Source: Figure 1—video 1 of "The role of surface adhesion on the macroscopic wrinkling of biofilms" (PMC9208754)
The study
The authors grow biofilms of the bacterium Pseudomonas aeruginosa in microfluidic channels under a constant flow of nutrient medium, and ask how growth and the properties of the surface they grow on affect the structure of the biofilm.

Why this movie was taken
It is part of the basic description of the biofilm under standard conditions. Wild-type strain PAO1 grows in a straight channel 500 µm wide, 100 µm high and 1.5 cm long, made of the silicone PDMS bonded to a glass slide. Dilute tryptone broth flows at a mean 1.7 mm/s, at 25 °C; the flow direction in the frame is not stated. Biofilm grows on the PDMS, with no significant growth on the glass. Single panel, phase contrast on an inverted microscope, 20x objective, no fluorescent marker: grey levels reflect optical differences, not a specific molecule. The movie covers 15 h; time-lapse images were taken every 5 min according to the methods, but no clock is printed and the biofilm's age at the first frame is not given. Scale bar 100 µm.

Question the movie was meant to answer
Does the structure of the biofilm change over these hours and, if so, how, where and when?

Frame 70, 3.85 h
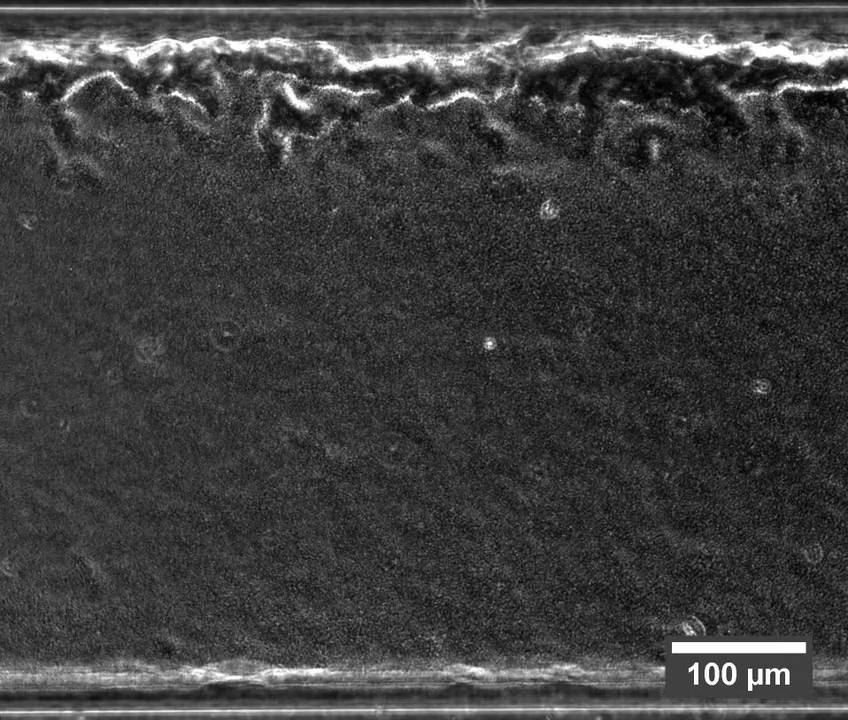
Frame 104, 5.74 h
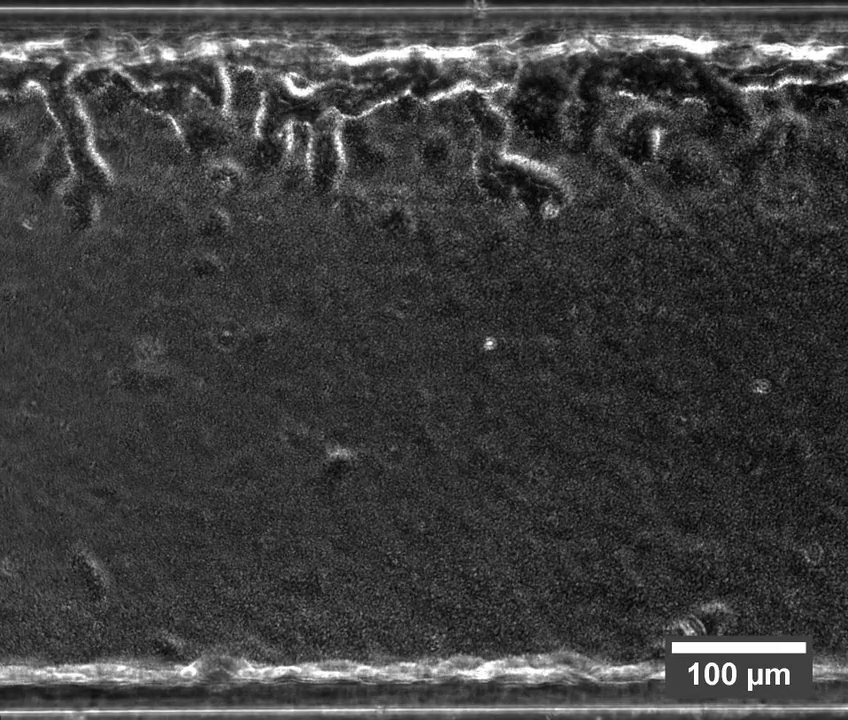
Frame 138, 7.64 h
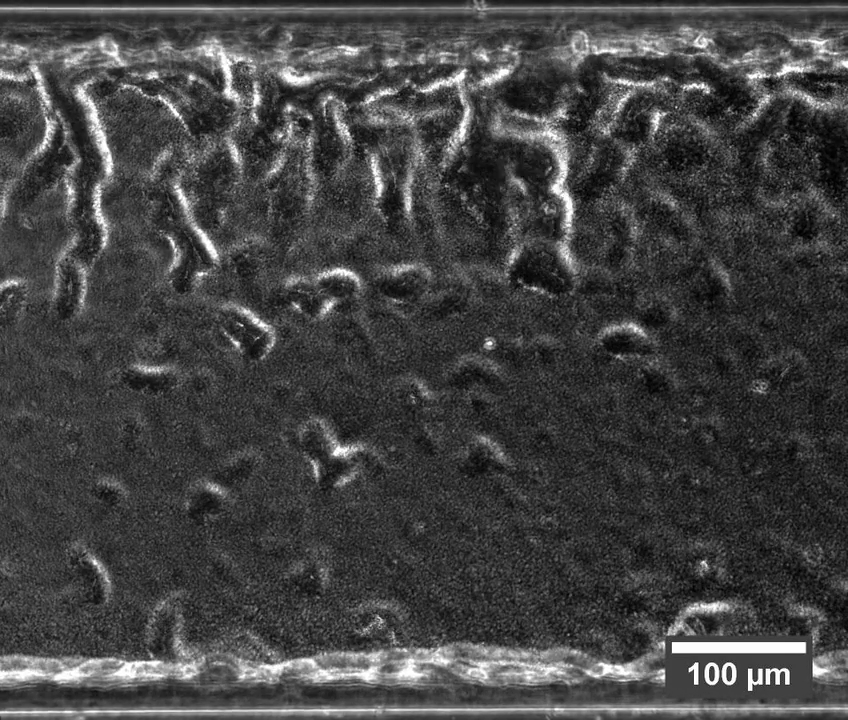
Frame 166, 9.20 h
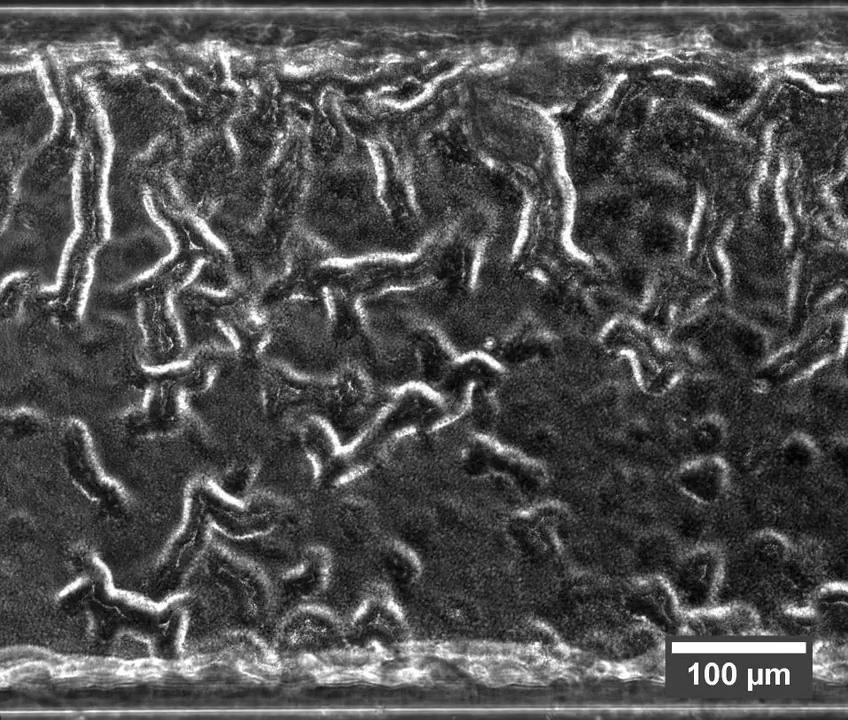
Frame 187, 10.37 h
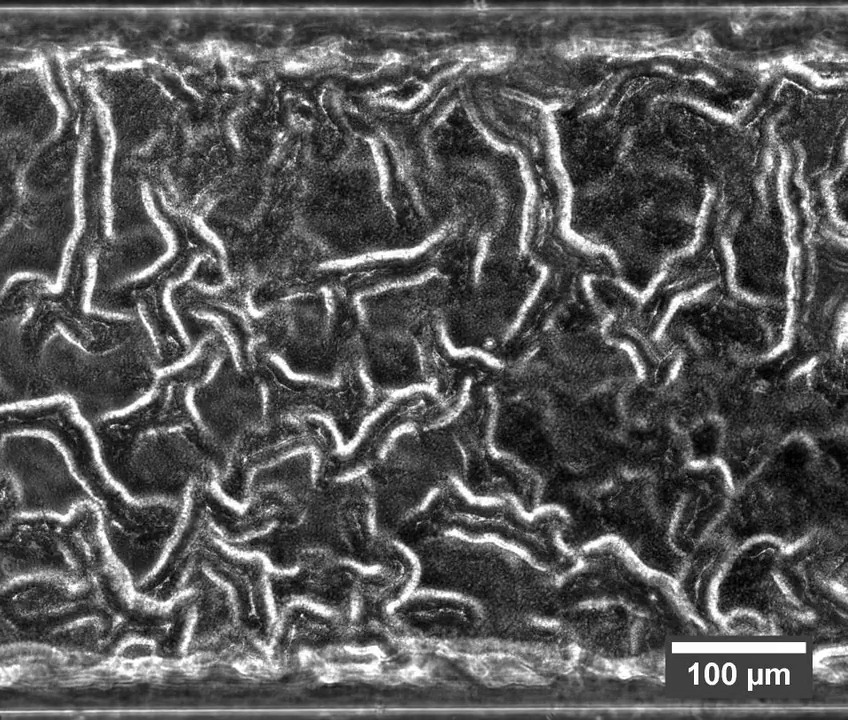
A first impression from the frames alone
A fold tip halts at a fixed mark for over an hour, then passes it by raising a separate blister beyond. Frames: by 5.52 h the ridge tip reaches a small ring-shaped mark that has not moved since 0 h. The tip is still at or curled around it at 5.74, 5.97, 6.41, 6.80 and 7.25 h. By 7.64 h a rounded blister has risen beyond the mark and joined the ridge, and the mark lies inside the fold outline. Two similar coincidences occur elsewhere. The zigzag near mid-channel ends at a small bright dot (8.1-9.4 h), and a later fold near the end of the view ends beside another ring mark (9.2-9.8 h). Inference: point inclusions or surface defects may pin the peeling front, so stress accumulates and is released in a jump. This would make small heterogeneities set both the layout of the network and its stop-and-go timing. The notes describe the jump but not the halt at the mark. The marks might lie on the glass, in which case the match is chance.

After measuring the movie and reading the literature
Biofilm fold pauses near speck, probably by chance
In one film, one peeling fold of a bacterial biofilm slows beside a tiny fixed speck and then leaps ahead by joining a blister, but most other pauses (46 of 56 counted) have no speck nearby and pauses are no more common at specks than at random places.

A Pseudomonas biofilm growing on silicone between two walls compresses itself, peels off in small blisters and folds into a network of hollow channels. The first reader saw one fold stop at a small fixed ring, then leap past it, and proposed that specks pin the peeling edge and release it in jumps.

Two tests that would settle this cannot be run here: the depth of the ring, and folds on patterned sticky dots. The cause of the pause is therefore untested.

The coincidence itself is seen. The ring is there from the first frame, the fold edge meets it by about frame 100, and part of the rim stays curled on it. A blister beyond joins the ridge between frames 137 and 139, leaving the ring inside the new channel. But the halt is not as described. The left flank is level beyond the ring at frame 100, the right by frames 116-120, and the final hold before the leap is some 17 µm past the ring. The blister was already forming by frames 100-118, so it was not a late release of stress.

The rest of the film is the control. Another ridge climbs by the same steps, small blisters lifting ahead and merging; one of its long rests has no mark in the test window, although others do. Across the channel, 10 of 56 halts at one threshold and 7 of 32 at another lay at a mark, the rate given by randomised marks (17% and 18%); moving marks onto halts raised it to 48% and 81%. Marks did not seed blisters above chance (2 of 18, 0 of 16), but that test was weak.

Against my reading: the cusp on the ring looks like pinning, and over all 29 marks peeling arrived slightly later at the mark than around it at three thresholds (P about 0.007 to 0.08, uncorrected). This did not hold consistently for the stronger marks.

The ring did not move when the biofilm lifted, so it was not part of the lifted film; silicone, glass or optics remain possible.

The source paper gives the general explanation: isolated wrinkles appear and merge, and blisters spread or stop by stress against adhesion. It follows no single tip. Defects are known to trigger blisters in cholera biofilms and tough patches to pin abiotic peel fronts.

My reading, for this movie only: ordinary stop-and-go peeling with a speck nearby by chance (about 0.75). One true local pinning event remains possible; a rule by which specks set layout and timing is not supported. Timing carries about 20% uncertainty because every sixth frame is a near-duplicate.

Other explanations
(1) Real local pinning by this inclusion or surface defect, about 0.17. For: cusp, flanks passing; the late-arrival hint. The mark matches its frame-1 image at zero shift (r=0.85, 0.84, 0.73 at frames 140, 145, 150) after the film lifted, so it was not carried by the lifted film. Against: no excess of halts at marks (10 of 56, 7 of 32); final hold beyond the mark. 
(2) Marks on glass or in the optics, so causally irrelevant: about 0.4 for this mark; compatible with the best explanation. A 12-µm ring suggests modest defocus rather than a plane 100 µm away, which speaks against glass, but this is inference: no z-stack, and drift is too small to separate planes. The dot (489,343) keeps r=0.95-0.99 at no more than 1 px shift to frame 160 while the fold beside it changes. 
(3) Marks seed blisters, about 0.1. For: first mid-channel blister (343,453) lies 14 px from a mark, a streak near (91,567) grows into a fold. Against: 2 of 18 nuclei within 16 px of a mark against 7.7% expected (P about 0.42), 0 of 16 at the other threshold. The detector is sparse and had no positive control, so this null is weak. 
(4) Focus, drift or splice artefact: rejected.

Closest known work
Nearest: PMC9208754 (source, opened): same film and system, isolated wrinkles merge, adhesion sets whether delamination spreads; no tip halts or marks. PMC6453567 (Yan 2019, passages opened): V. cholerae on agar with punched holes; defects trigger blisters. Same: defects can set where delamination occurs; differs: nucleation at large holes, not halting of a front. PMC5703941 (passages opened): tough patches pin a peel front with initiation, propagation and arrest; cites film peeling from PDMS with ink pinning sites; abiotic and designed. PMC4355740 (passages opened): simulated wrinkles hampered by random substrate pinning; abiotic. PMC5263886 (passages opened): blisters nucleate at defects, grow and coalesce; abiotic. PMC5863959 (title and opening only): localised cell death as wrinkle trigger. Left as new: only one unproven event, a biofilm peel edge dwelling at a mark.

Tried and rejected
Marks pin tips generally: 10 of 56 and 7 of 32 plateaus at marks, no excess over randomised marks, working positive control. Marks seed blisters: 2 of 18 and 0 of 16 nuclei near marks, chance level, weak test. Arrival maps at 29 marks: lateness in the same direction at three thresholds (P about 0.007-0.08) but inconsistent in the stronger-mark subsets and uncorrected; kept as an unexplained hint, not rejected. Mark carried by the biofilm: rejected to about frame 150; later correlations are no better than a blank control. Drift and splice: rejected; regular duplicate frames only. Other movies: no fold growth. Plateau lengths depend on threshold because strip tips can join neighbouring structures.

